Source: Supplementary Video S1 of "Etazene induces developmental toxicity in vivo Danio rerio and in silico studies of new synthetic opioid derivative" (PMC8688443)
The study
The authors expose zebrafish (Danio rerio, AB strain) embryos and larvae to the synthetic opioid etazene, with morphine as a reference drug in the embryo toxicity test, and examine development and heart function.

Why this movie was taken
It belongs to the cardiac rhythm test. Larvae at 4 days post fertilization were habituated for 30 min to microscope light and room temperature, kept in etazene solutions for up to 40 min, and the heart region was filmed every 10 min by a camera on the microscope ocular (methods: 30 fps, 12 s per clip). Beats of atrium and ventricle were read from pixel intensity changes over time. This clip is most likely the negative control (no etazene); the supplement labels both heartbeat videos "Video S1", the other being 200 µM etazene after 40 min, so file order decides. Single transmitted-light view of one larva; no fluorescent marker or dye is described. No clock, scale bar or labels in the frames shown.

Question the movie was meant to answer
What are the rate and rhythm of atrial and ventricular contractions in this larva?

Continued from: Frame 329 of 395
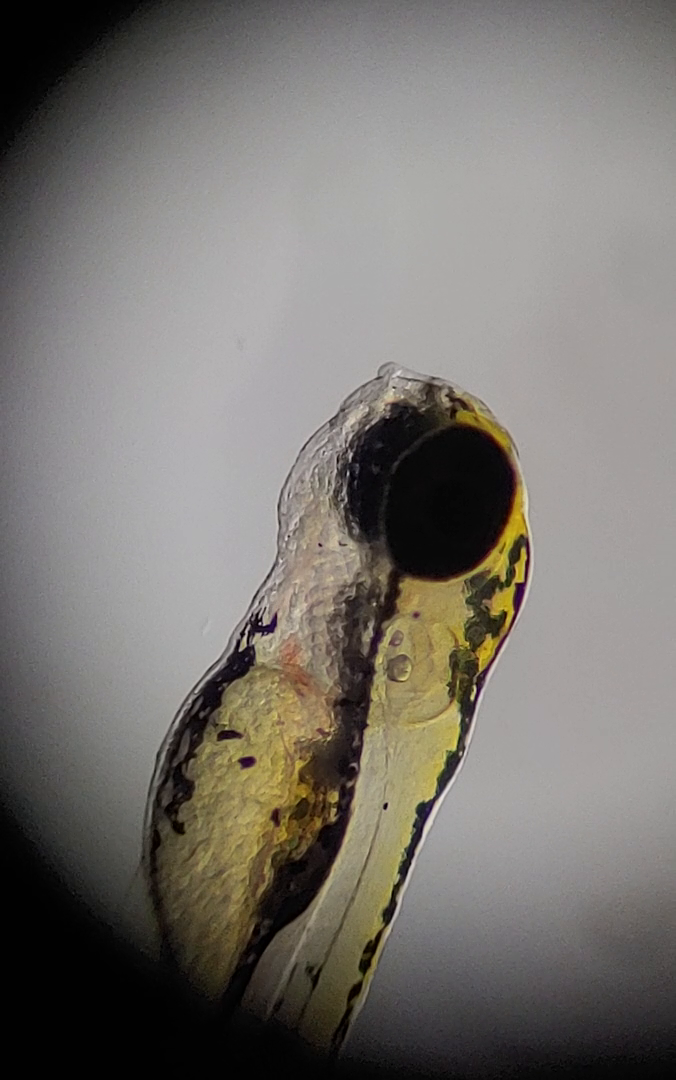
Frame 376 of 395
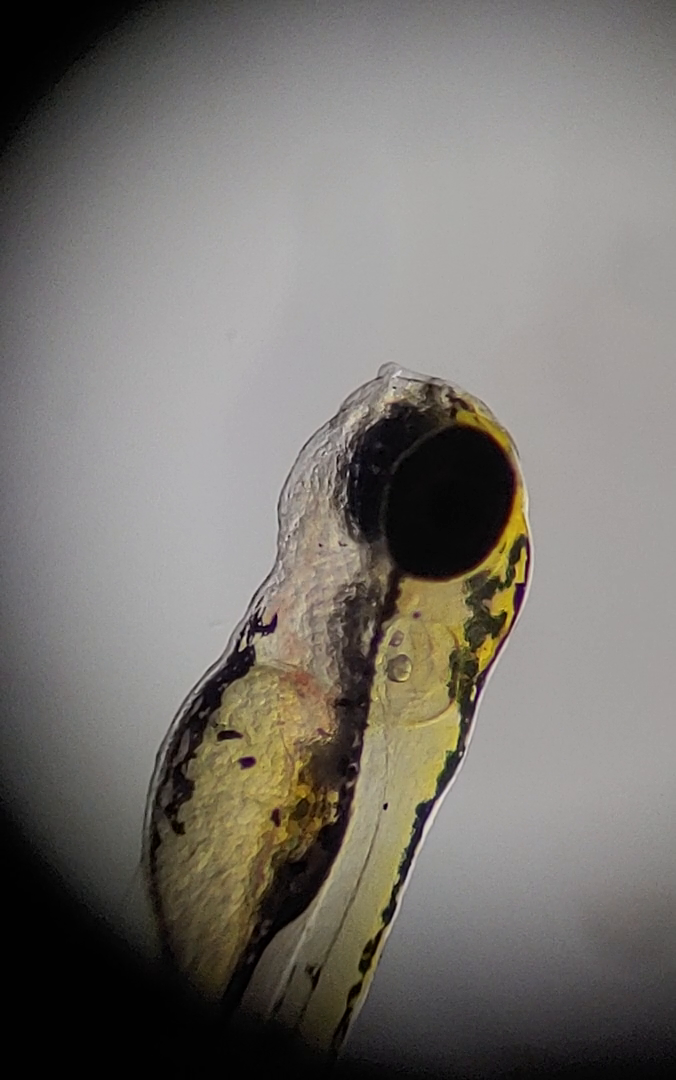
The heart holds the same rhythm and ends this interval partway through another atrial contraction. The probable atrium empties three times, each time with one filling of the probable ventricle, and is then caught about half empty on the fourth, with blood already appearing beside the ventral pigment cells.

The emptyings remain 13.7 to 13.9 frames apart, near 2.2 beats per second or 130 per minute at the stated 30 fps. The current one comes 97 frames after the matching phase at frame 279, which is seven whole cycles, all of them followed. Pacemaker timing has therefore stayed steady for this 3.2 s without pause or drift.

Every atrial contraction completed in the interval was followed by ventricular filling, and the ventricle then lost its tint each time as blood spread forward. Intermittent failure of conduction to the ventricle would have left a filling missing, and none is.

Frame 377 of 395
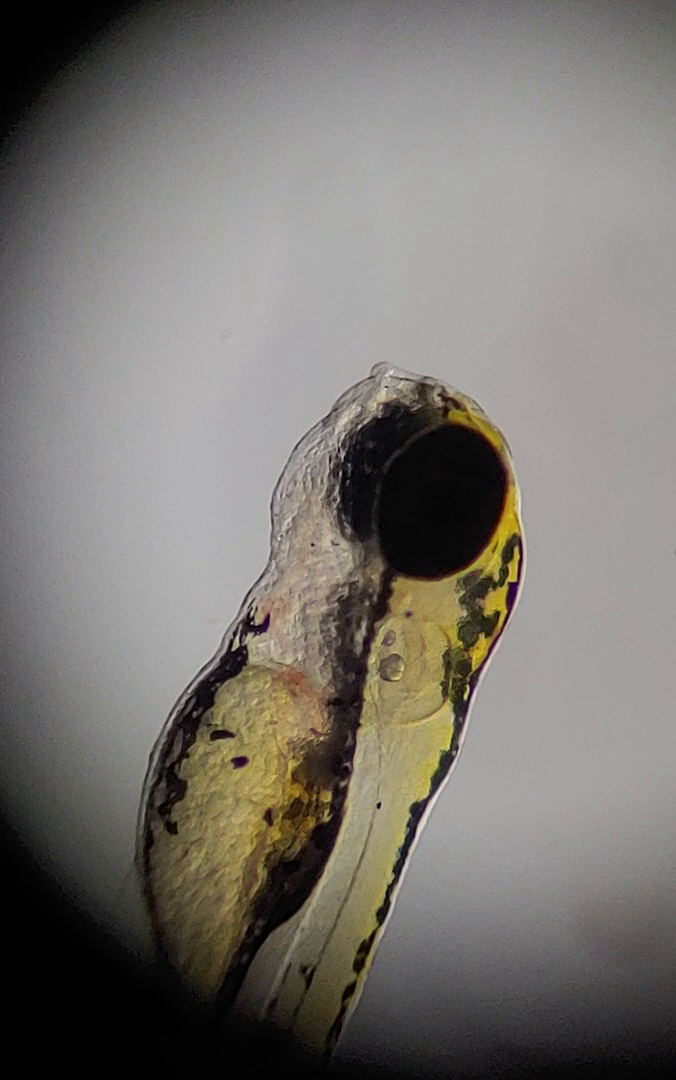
The atrium completes most of the contraction already under way in the last frame, and the ventricle fills. In this single step (about 0.03 s at the stated 30 fps), the forward part of the probable atrium loses nearly all its remaining haemoglobin tint, while tint beside the ventral pigment cells rises to about four-fifths of its usual peak. The tint left at the yolk's front edge lies along the inflow path and is probably venous blood waiting behind the atrium. This is the rapid transfer seen in earlier beats, but one step adds nothing on rate or one-to-one coupling.

The whole view also jumps, by the same amount for eye, otoliths, yolk and the bright field's edge, and the body does not bend. The camera was therefore knocked, and the larva did not twitch. Intensity traces from a fixed region could show this jump as a false beat; the blood transfer remains visible relative to the pigment cells and yolk.

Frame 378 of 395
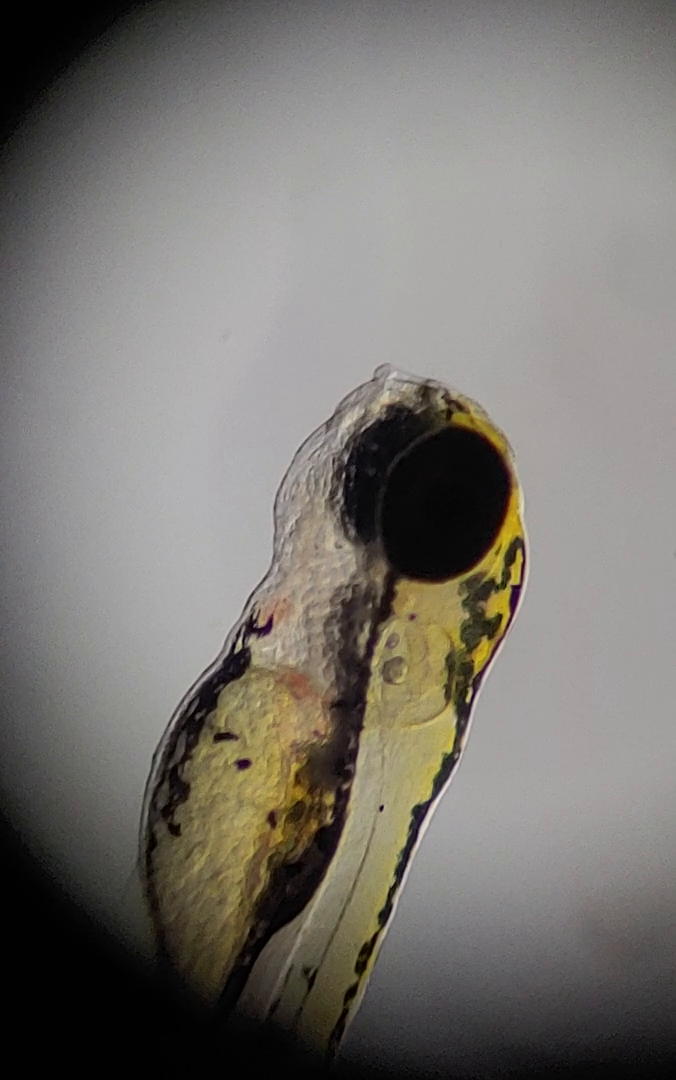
The ventricle reaches the end of filling as the atrium finishes emptying, so this beat also shows atrial emptying followed by ventricular filling. Over one more frame (about 0.03 s at the stated 30 fps), the haemoglobin tint beside the ventral pigment cells becomes slightly broader and stronger and matches the peaks of earlier beats. It arrives about 0.1 s after the atrium first began to fade, at frame 375, and about 0.07 s after it was half empty, which agrees with the transfer time seen before. This adds another beat with one-to-one coupling.

The forward atrium is now essentially clear, so the tint remaining at the yolk's front edge is probably venous blood in the inflow path and not blood still leaving the chamber.

The view swings partly back after the camera was knocked, with no tail-driven bend, so the change in blood distribution is judged against the pigment cells and yolk.

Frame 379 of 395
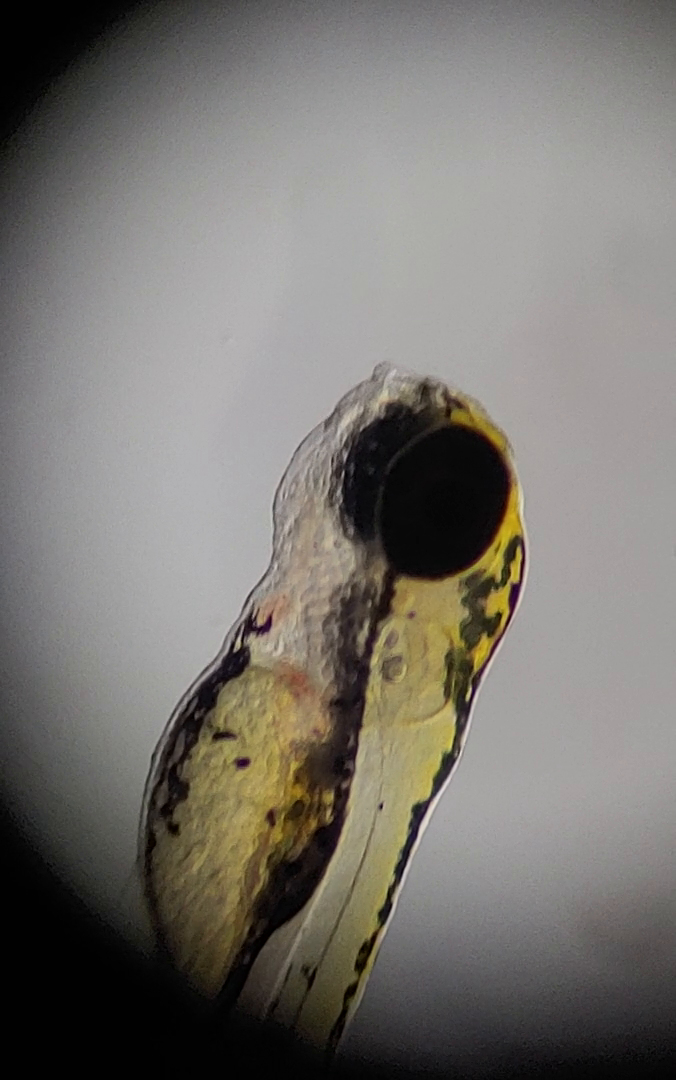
The ventricle is at the top of its filling or just starting to contract. Its haemoglobin tint beside the ventral pigment cells stays clear but, unlike over the previous two frames, no longer broadens or strengthens noticeably. About 0.13 s after the atrium began to fade at frame 375 (at the stated 30 fps), this levelling fits the end of rapid transfer, just before or at the start of ventricular contraction. Ejection itself is not yet clear, since the ventral tint has hardly weakened.

The forward atrium is still empty. Small differences in tint at the yolk's front edge are within frame-to-frame flicker and do not show that the atrium has begun to refill.

The camera view is still wobbling and is a little blurred, so small intensity changes carry little weight here. The step adds no new information on rate or coupling.

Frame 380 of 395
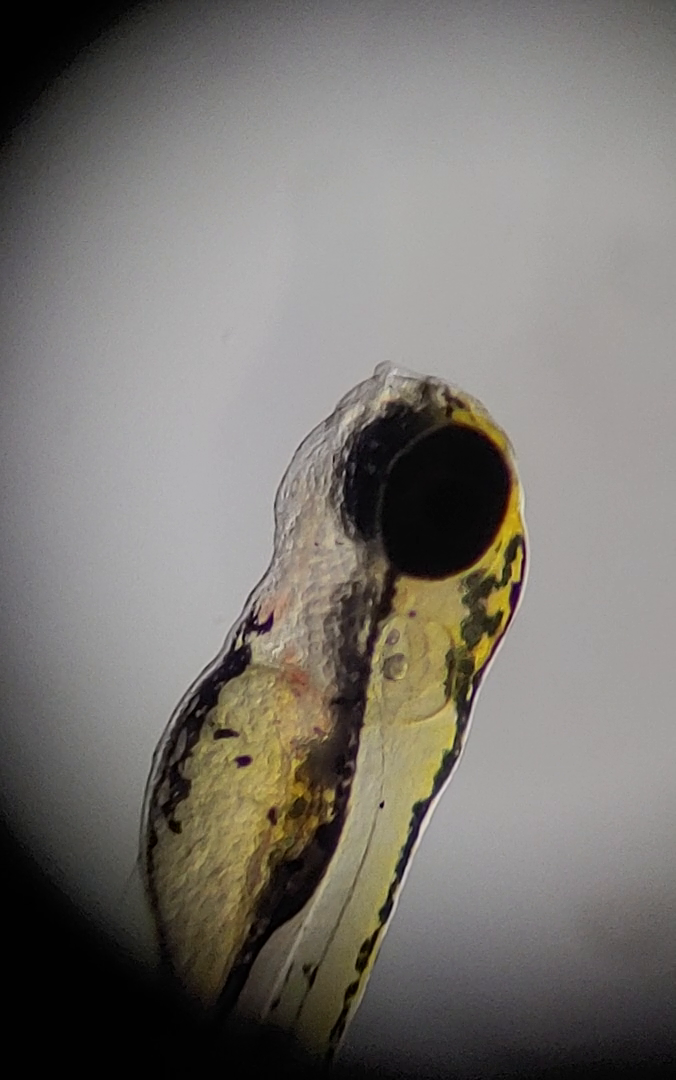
The ventricle has begun to eject while the atrium starts to refill. Beside the ventral pigment cells, the haemoglobin tint that had levelled off is now weaker and narrower. At the front of the yolk, tint reaches slightly further forward, into the empty probable atrium. This opposite change in the two chambers, about 0.17 s after the atrium began to fade at frame 375 (at the stated 30 fps), follows the order of earlier beats, with filling having peaked around frames 378 to 379.

The atrium is probably relaxing and taking in venous blood as the ventricular muscle contracts. The new atrial tint appears first on the side joined to the inflow path, which favours venous filling, though some backflow from the ventricle cannot be excluded from one step.

The image sharpens in this frame while the view still wobbles from the camera knock, so the size of the tint change is less certain than its direction.

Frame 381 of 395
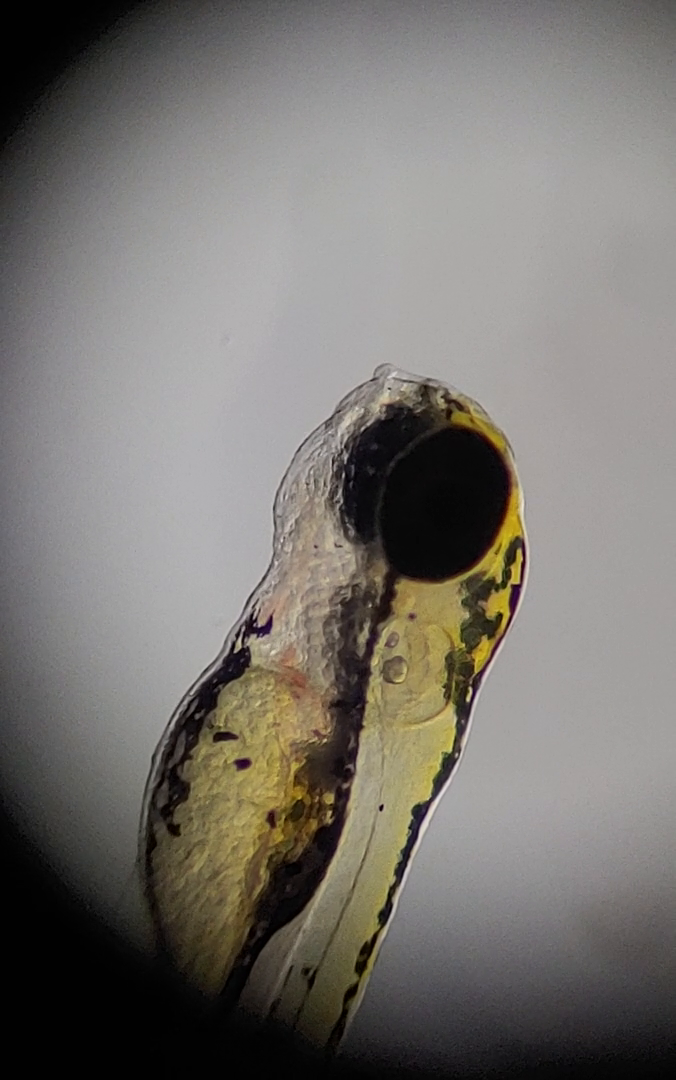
The atrium continues to refill while the ventricle is ejecting, extending the reversal that began in the previous frame. Over this single frame (about 0.03 s at the stated 30 fps), the haemoglobin tint at the front of the yolk spreads further forward into the probable atrium, which is now rather more than a third full. Beside the ventral pigment cells the tint drops by about a fifth of its full swing, so a little over half of the ventricular tint remains.

Faint tint strengthens at the same time in the tissue just ahead of the ventricle, so most of the blood is probably leaving forward toward the gills. The atrial tint has grown for two steps in a row, and venous inflow into the relaxing chamber is its likely source, though some backflow from the ventricle remains possible.

About 0.2 s after atrial fading began, the beat is a little over 40% complete, so rate and regularity gain no new test.

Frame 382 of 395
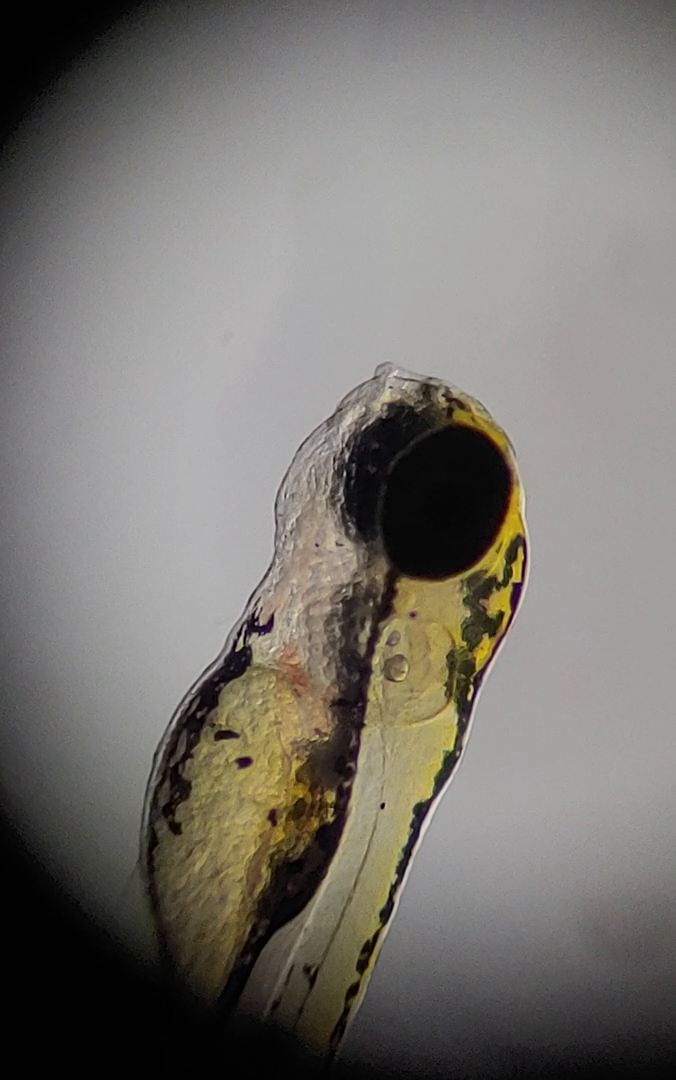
The atrium goes on refilling as the ventricle ejects. In this single frame (about 0.03 s at the stated 30 fps), the haemoglobin tint at the front of the yolk strengthens and reaches further forward, so the probable atrium is now about half full, while the tint beside the ventral pigment cells falls by another fifth of its swing to well under half.

This is the third step in a row in which atrial tint has grown by a similar amount, which shows steady filling of a relaxing atrium. Venous inflow remains the likely source, because the atrial tint stays continuous with the inflow path along the yolk, and the inflow tint itself has weakened over the same steps, as it would if that pool were draining into the atrium. Some backflow from the ventricle cannot be excluded.

About 0.23 s after atrial fading began at frame 375, the beat is about half complete. The next atrial contraction, needed to test the rhythm again, has not begun.

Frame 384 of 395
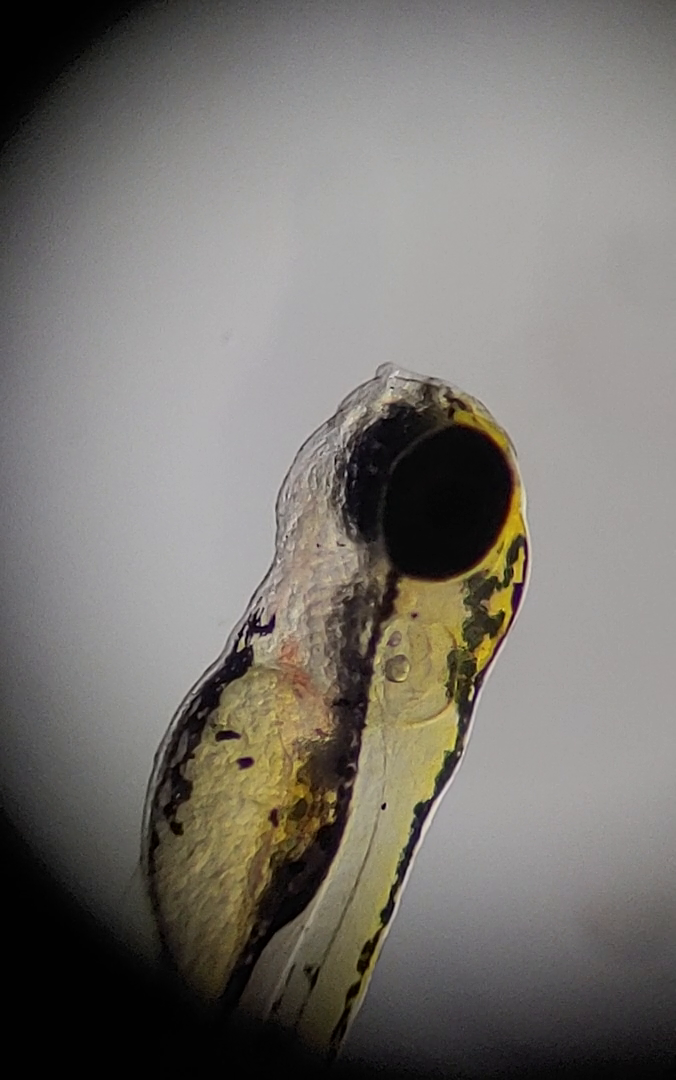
The atrium is still relaxed and refilling, and the ventricle finishes emptying. Over these two frames (about 0.07 s at the stated 30 fps), the haemoglobin tint at the front of the yolk gains roughly another fifth of its full swing, bringing the probable atrium to about three-quarters full, still joined to the inflow path. Beside the ventral pigment cells the tint falls to near its minimum, so ejection is almost over.

The atrium is filling only slightly more slowly than in the previous steps and has not levelled off, so venous inflow probably continues after the ventricle has emptied. Blood still entering the atrium at that point is unlikely to be ventricular backflow, which strengthens the venous source.

This moment is about 0.3 s after atrial fading began at frame 375, some two-thirds of the 14-frame cycle. If the rhythm holds, the next atrial emptying should start near frame 389. It has not begun, so rate and coupling gain no new test.

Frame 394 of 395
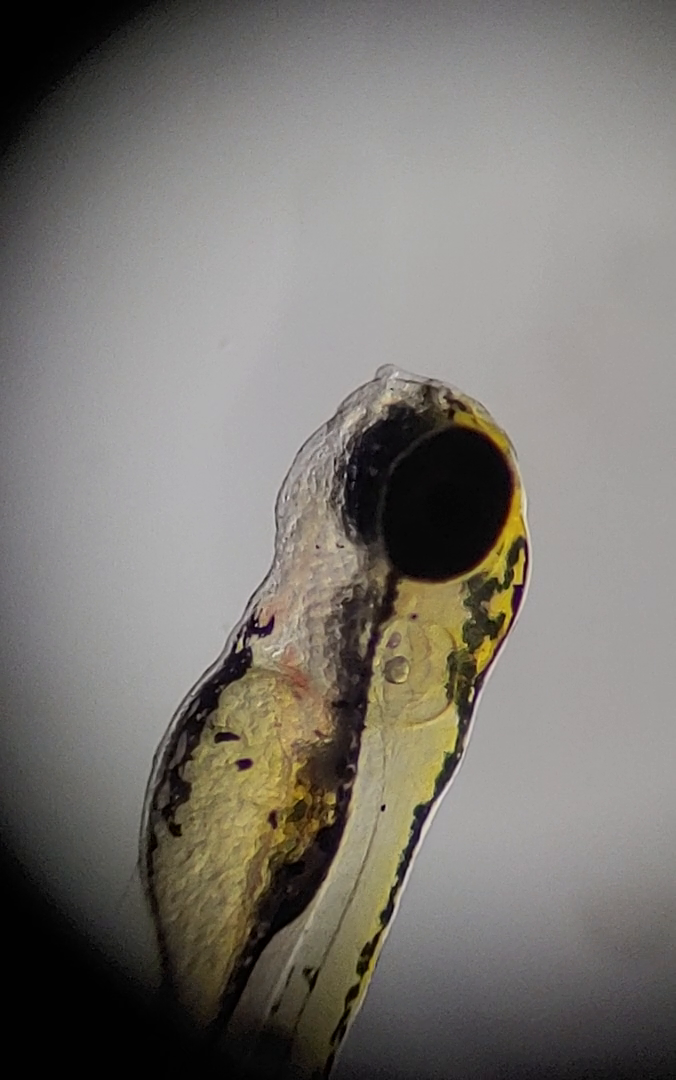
The atrium finishes filling, contracts on schedule and passes its blood to the ventricle, completing another beat. The probable atrium enlarges until about frame 388 while the ventricle holds little blood. Its tint begins to fade at frame 389, and by frame 391 the forward part is empty and the probable ventricle beside the ventral pigment cells is full. The ventricle stays full through about frame 393, and by the end its tint weakens as ejection begins and the atrium takes in the first blood of the next filling.

Atrial half-emptying comes 13.9 frames after the last one, and ventricular filling 13 to 14 frames after the last, so both chambers keep time. This extends regular rhythm and one-to-one coupling to the end of the clip, at about 130 beats per minute at 30 fps. If the 395 frames really span 12 s, the rate would be about 10% higher. Over the movie so far, every atrial emptying has had its ventricular filling.

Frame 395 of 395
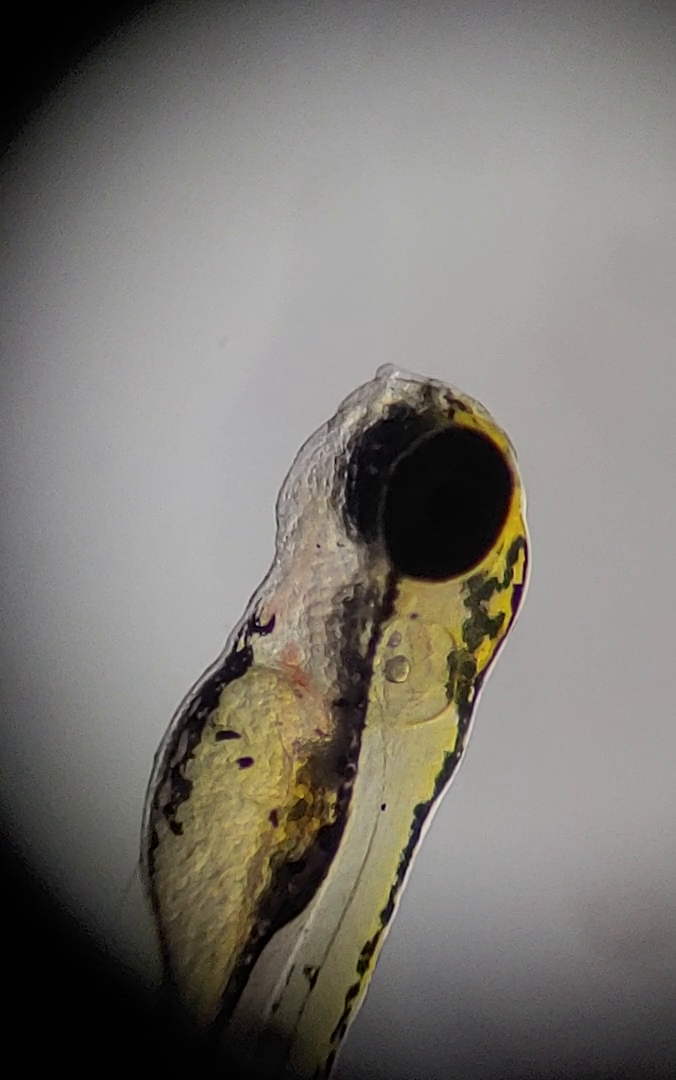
The atrium is in early refilling while the ventricle is partway through ejection as the clip ends. Over this single frame (about 0.03 s at the stated 30 fps), the haemoglobin tint at the front of the yolk extends forward until the probable atrium is nearly half full, and the tint beside the ventral pigment cells falls by about a seventh of its swing, with more than half still present. This state resembles frames 381 to 382, about one cycle earlier, as the steady rhythm predicts. Venous inflow is the likely source of the returning atrial blood, though some backflow remains possible.

The larva's heart has made 29 atrial emptyings in the clip, each with one ventricular filling, at about 130 per minute (30 fps) and with cycles equal to within half a frame. There is no pause, dropped beat or arrhythmia. That fits an untreated larva, but the clip alone cannot establish treatment.

